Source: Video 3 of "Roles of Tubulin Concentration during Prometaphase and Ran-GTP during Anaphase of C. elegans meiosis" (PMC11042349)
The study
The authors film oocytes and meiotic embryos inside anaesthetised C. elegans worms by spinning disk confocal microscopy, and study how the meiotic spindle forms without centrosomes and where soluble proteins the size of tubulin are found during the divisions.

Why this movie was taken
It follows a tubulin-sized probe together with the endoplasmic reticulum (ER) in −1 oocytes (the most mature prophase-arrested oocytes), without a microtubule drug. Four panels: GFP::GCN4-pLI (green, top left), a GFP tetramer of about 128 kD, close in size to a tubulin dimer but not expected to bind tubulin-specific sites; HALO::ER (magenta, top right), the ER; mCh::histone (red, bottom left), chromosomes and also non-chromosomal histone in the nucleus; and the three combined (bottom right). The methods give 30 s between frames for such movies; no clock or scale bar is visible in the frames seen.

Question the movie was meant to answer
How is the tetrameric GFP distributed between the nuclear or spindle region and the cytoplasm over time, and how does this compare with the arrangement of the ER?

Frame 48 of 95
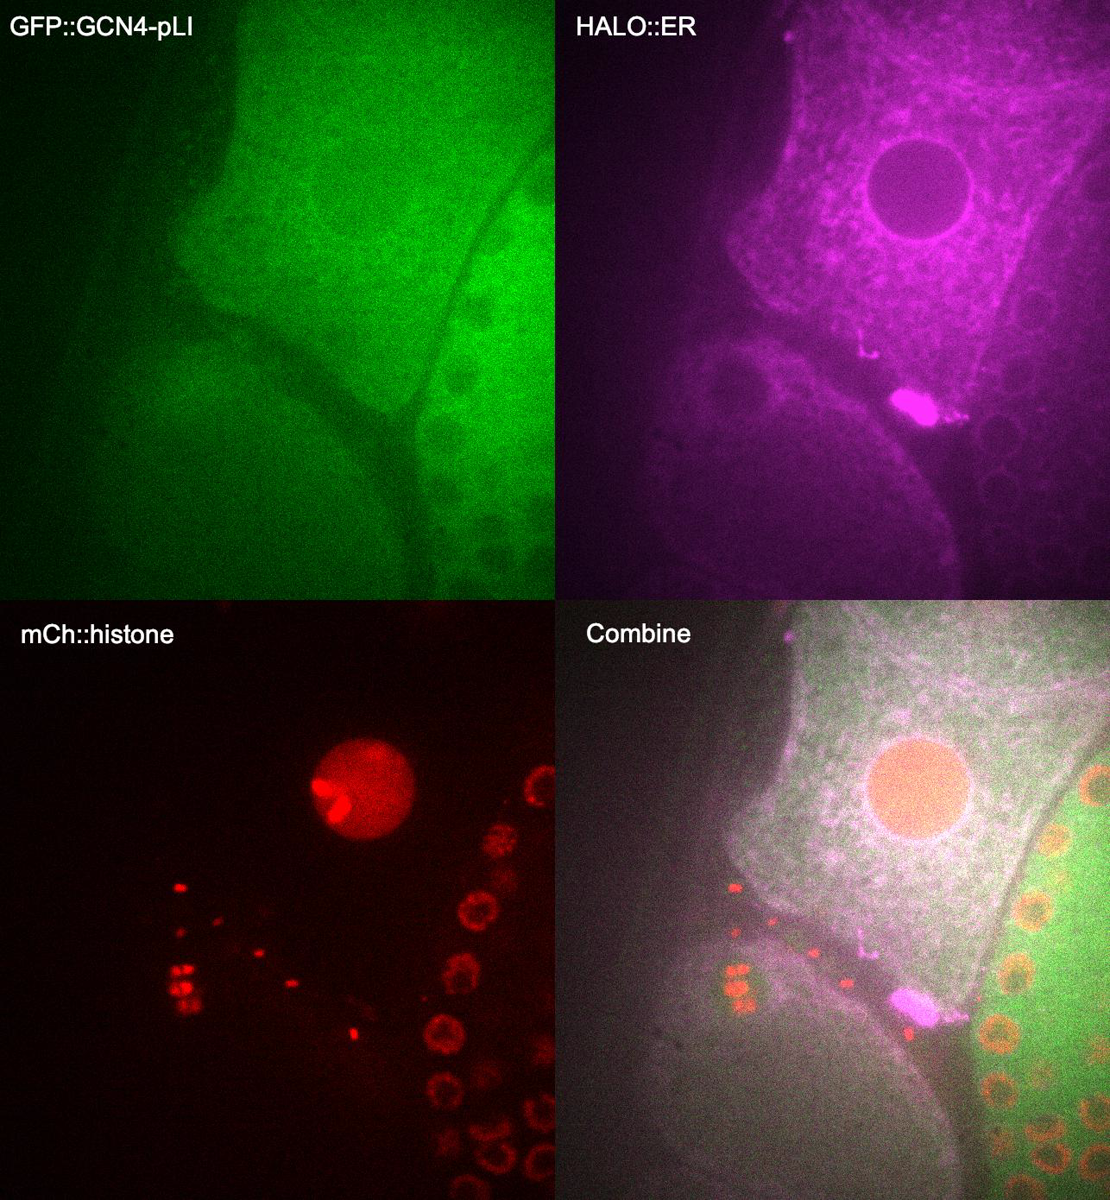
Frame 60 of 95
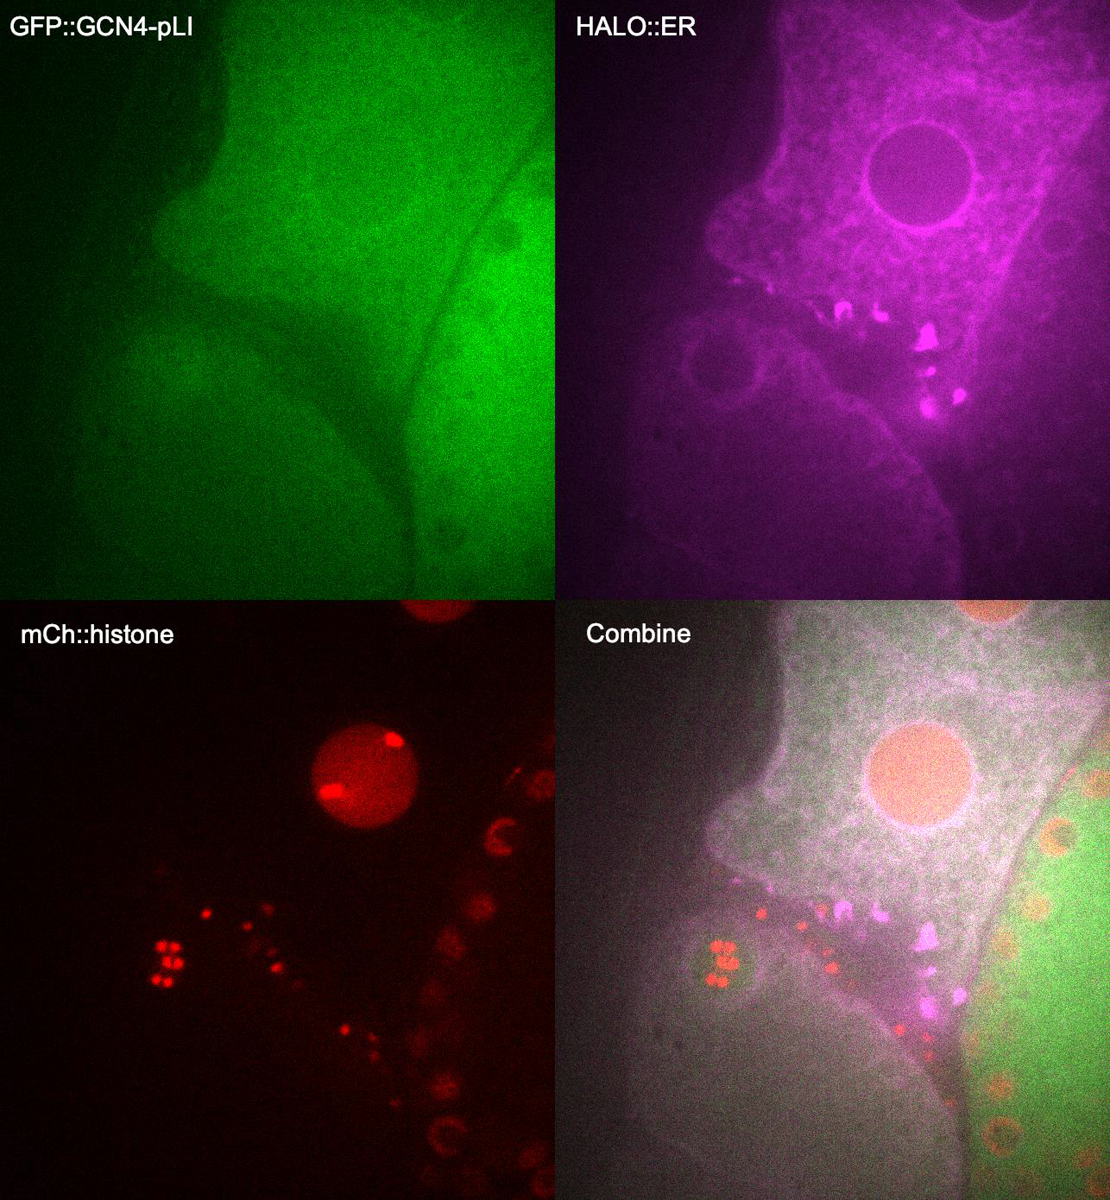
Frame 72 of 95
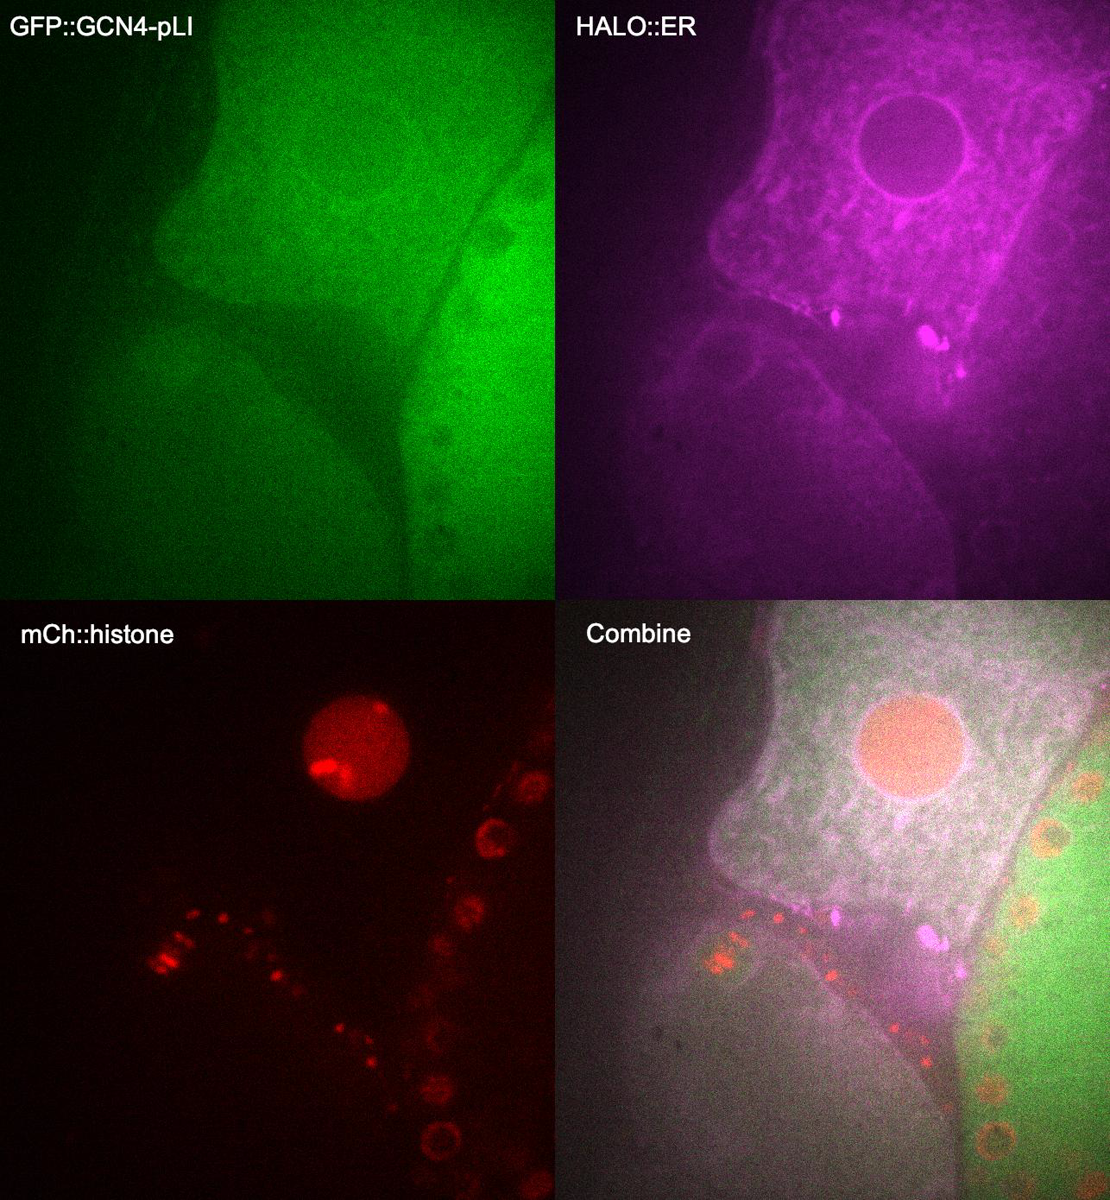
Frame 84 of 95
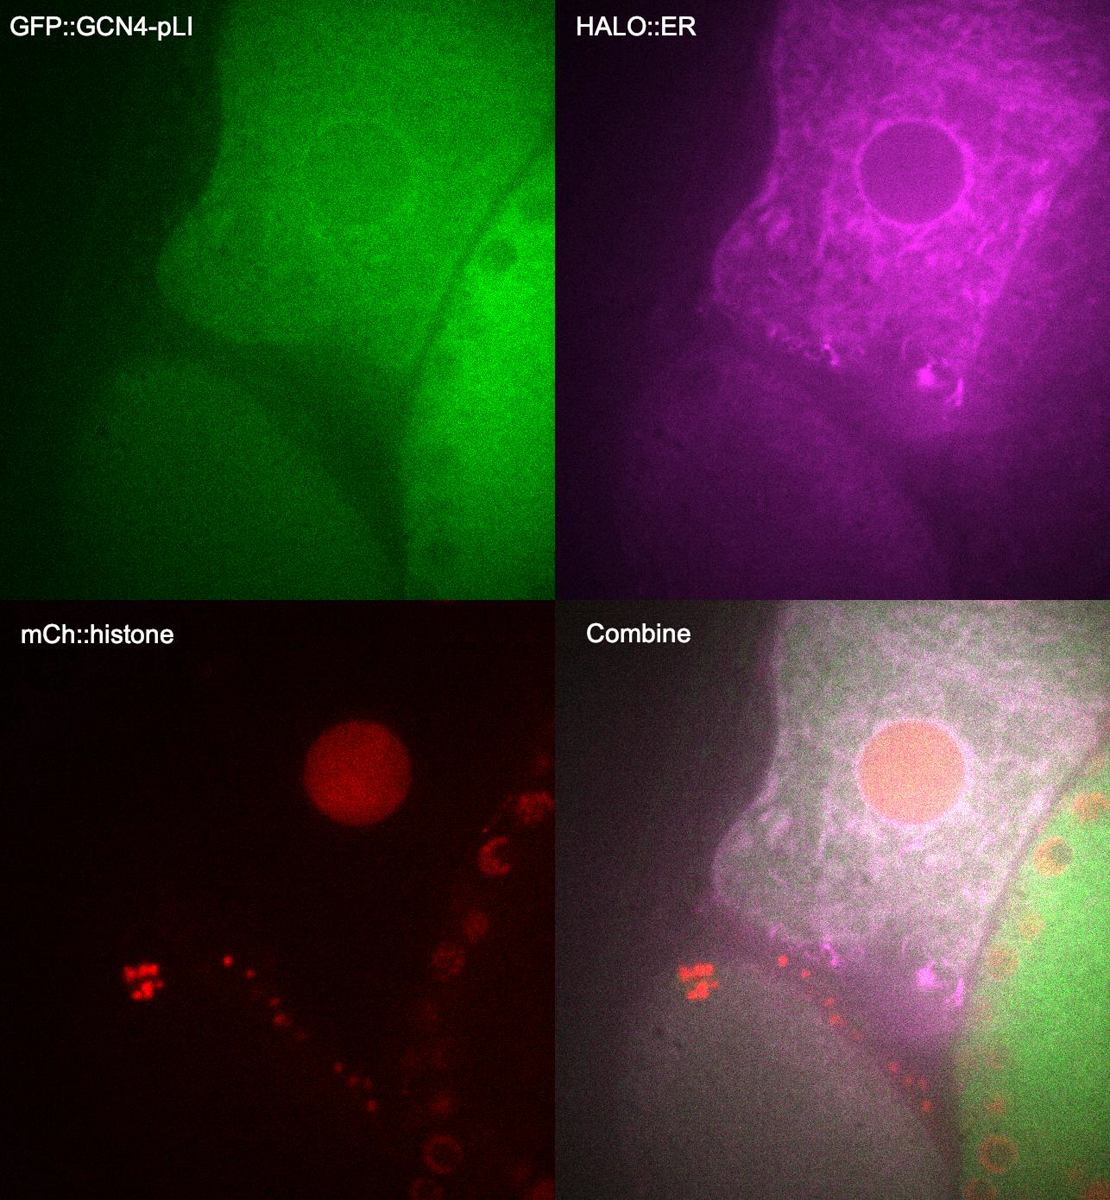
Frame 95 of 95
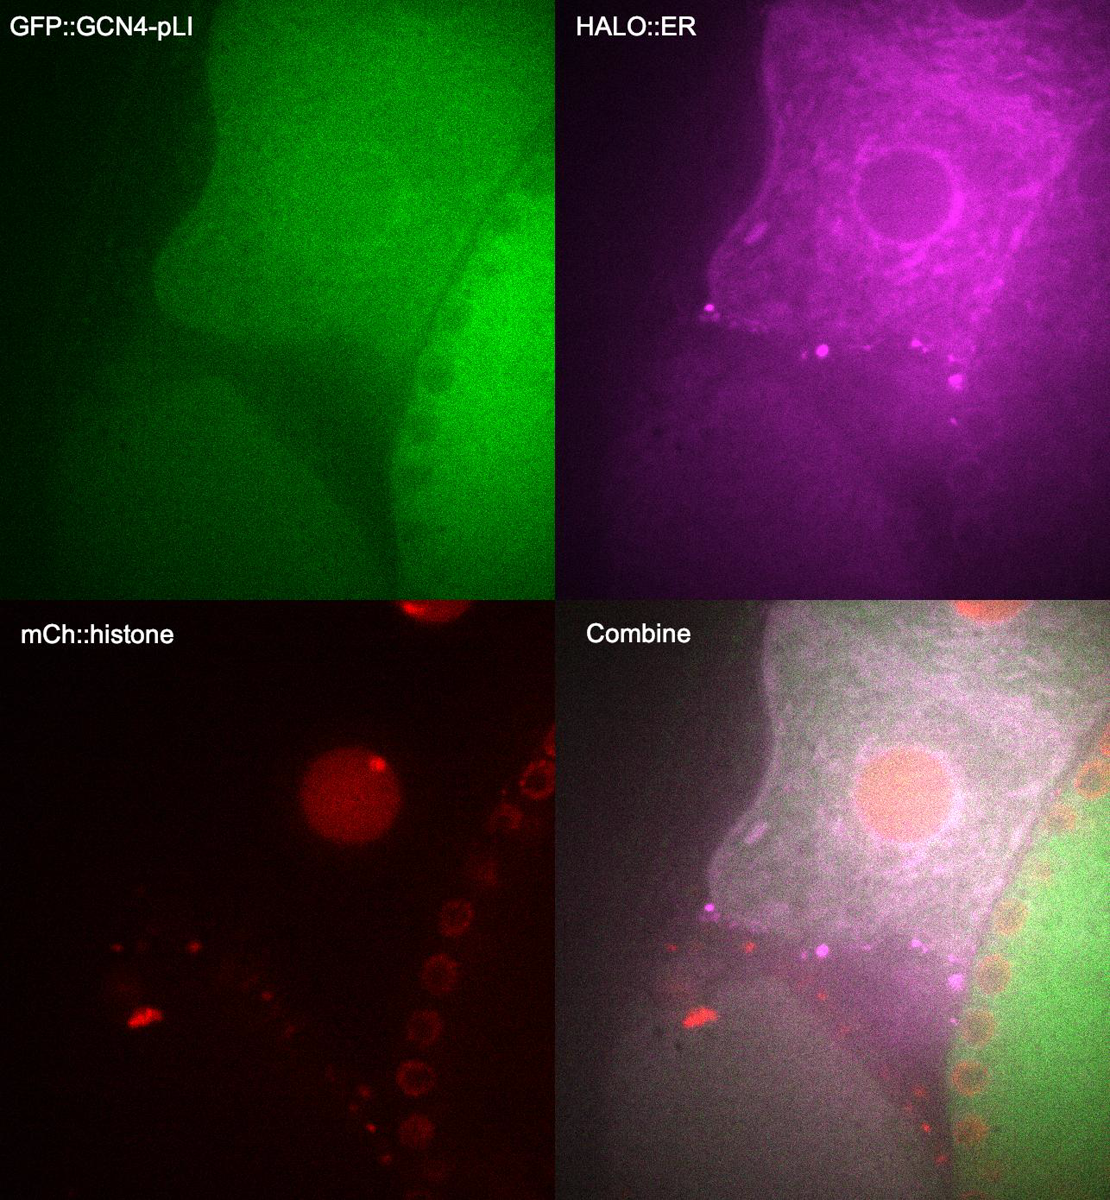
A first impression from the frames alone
Tetramer evens out before the chromosome sets part, and possibly before the last ER-poor patch disappears. Seen: a modest tetramer excess surrounds the sharp chromosome grid around frames 76-78 and is no longer evident by about 84. Two separated bars are clear only from about 86. The notes place loss of the last ER-poor patch at about frame 87, after the tetramer levelled. If that lag is real, ER alone does not set the excess: other organelles such as yolk or mitochondria may enter first, or binding may end at anaphase onset. This order is the most direct test in the movie of the organelle-exclusion idea.

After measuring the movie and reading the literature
Protein pool persists as egg chromosomes start separating
In the one worm egg filmed, the extra soluble protein around the chromosomes draws inward but is still present between them as they begin to part, and whether it leaves before the surrounding membrane network moves in cannot be decided.

The test this idea needs, tetramer against ER in z-stacks of several oocytes with yolk and mitochondrial markers, cannot be run: there is one oocyte in one plane, and no other meiotic movie I opened has both channels. What follows describes 1 of 1 oocyte.

The reader proposed that the soluble tetramer around the meiosis I chromosomes levels out before they part, and perhaps before the last ER-poor patch disappears. The excess is real: 14-17% over the spindle at frames 75-78, against 0.998 ± 0.020 at interior control sites. Its outer halo fades early, to about 3% by frame 84.

The first ordering does not hold as stated. Chromosome spacing starts to rise at frame 82.5 ± 0.5, and two rows are visible by 83-85. Between the chromosomes the tetramer remains 17-19% above cytoplasm at frames 84-86, 13% at 87-88 and 5% at 90. The nearest cortical control site stays at 1.02-1.05 over those frames. Histone leakage does not explain it. Two measurements cut the other way: a thin shell around the chromatin has fallen to 1.07-1.08 by frame 84, with a half-fall before or around separation, and other cortical sites read 1.06-1.17, so near the edge only the change with time can be trusted.

The second ordering, tetramer before ER, is undecided. Both zones shrink inward over the same broad period. The shell shows no resolvable lag. The chromosome mask puts the tetramer first in 2 of 3 analysis windows, and between the plates at 89-90 about a third of the tetramer excess remains against nearly three quarters of the ER deficit. Yet the central disc shows ER nearly level by then. Focus jumps and spindle rotation make a few frames' lag hard to trust.

Other movies help little. Non-polymerising tubulin, imaged each minute, cannot separate the events and shows no enrichment between plates. In one mitosis the excess is still 1.29 when chromosomes first part.

The best reading is a compartment that contracts inward and empties in early anaphase; that ER bounds it is inference. The source paper already reports dispersal at anaphase I, coincident with ER change, as stage averages, and its tomograms show no large ER sheets in early anaphase. Left over is a spatial detail in one oocyte: a lead, not a finding.

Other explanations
1. Tetramer leaves before ER finishes entering. For: chromosome-mask lag in 2 of 3 windows; gap at 89-90. Against: disc ER is nearly level at 89, shell lags include zero, ER readings near the cortex are gradient-prone. About 0.25. Even if true, it occurs during separation, later than the reader placed it.
2. Tetramer completely level before separation (the reader's first claim). For: shell measure; T349E decline at 26-27. Against: disc and gap at 84-86. About 0.07.
3. Focus jumps and spindle rotation set the apparent times. For: jumps at 82/83 and 85/86, axis turning at 78-84. Against: the outer annulus falls at 77-78 within one stable focal run. Likely shifts timings by a few frames; sole cause about 0.12.
4. Yolk or mitochondria enter first, or binding ends at anaphase onset. Neither was testable here; about 0.05 each.

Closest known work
Nearest: PMC11042349 (opened; source) and PMC11222656 (opened; journal version): same tetramer, same dispersal at anaphase I, called coincident with ER. Left as new: only the spatial detail that the loss runs from outside inward and the remainder between plates outlasts the start of separation, in one oocyte. PMC12495482 (opened): ER excluded through metaphase I, forcing it in widens the spindle; no tetramer or anaphase timing. Not read: Schweizer et al. 2015 (envelope concentrates tubulin) and Poteryaev et al. 2005 (ER dispersal), both cited in the source. PMC9671068: search opening only.

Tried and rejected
A ring ratio was dominated by the left-right ER gradient; replaced by a local plane fit with controls. Sigmoid ER half-times hit fit limits or shifted with window, so no lag is claimed in either direction. Bleed-through rejected on sperm nuclei. Cortical controls run afterwards weakened the absolute gap value, leaving its change with time. Spacing outside frames 75-90 is unreliable. In the mitosis measurement the ER core value rises as ER gathers at the spindle, so it was not used as an order test.

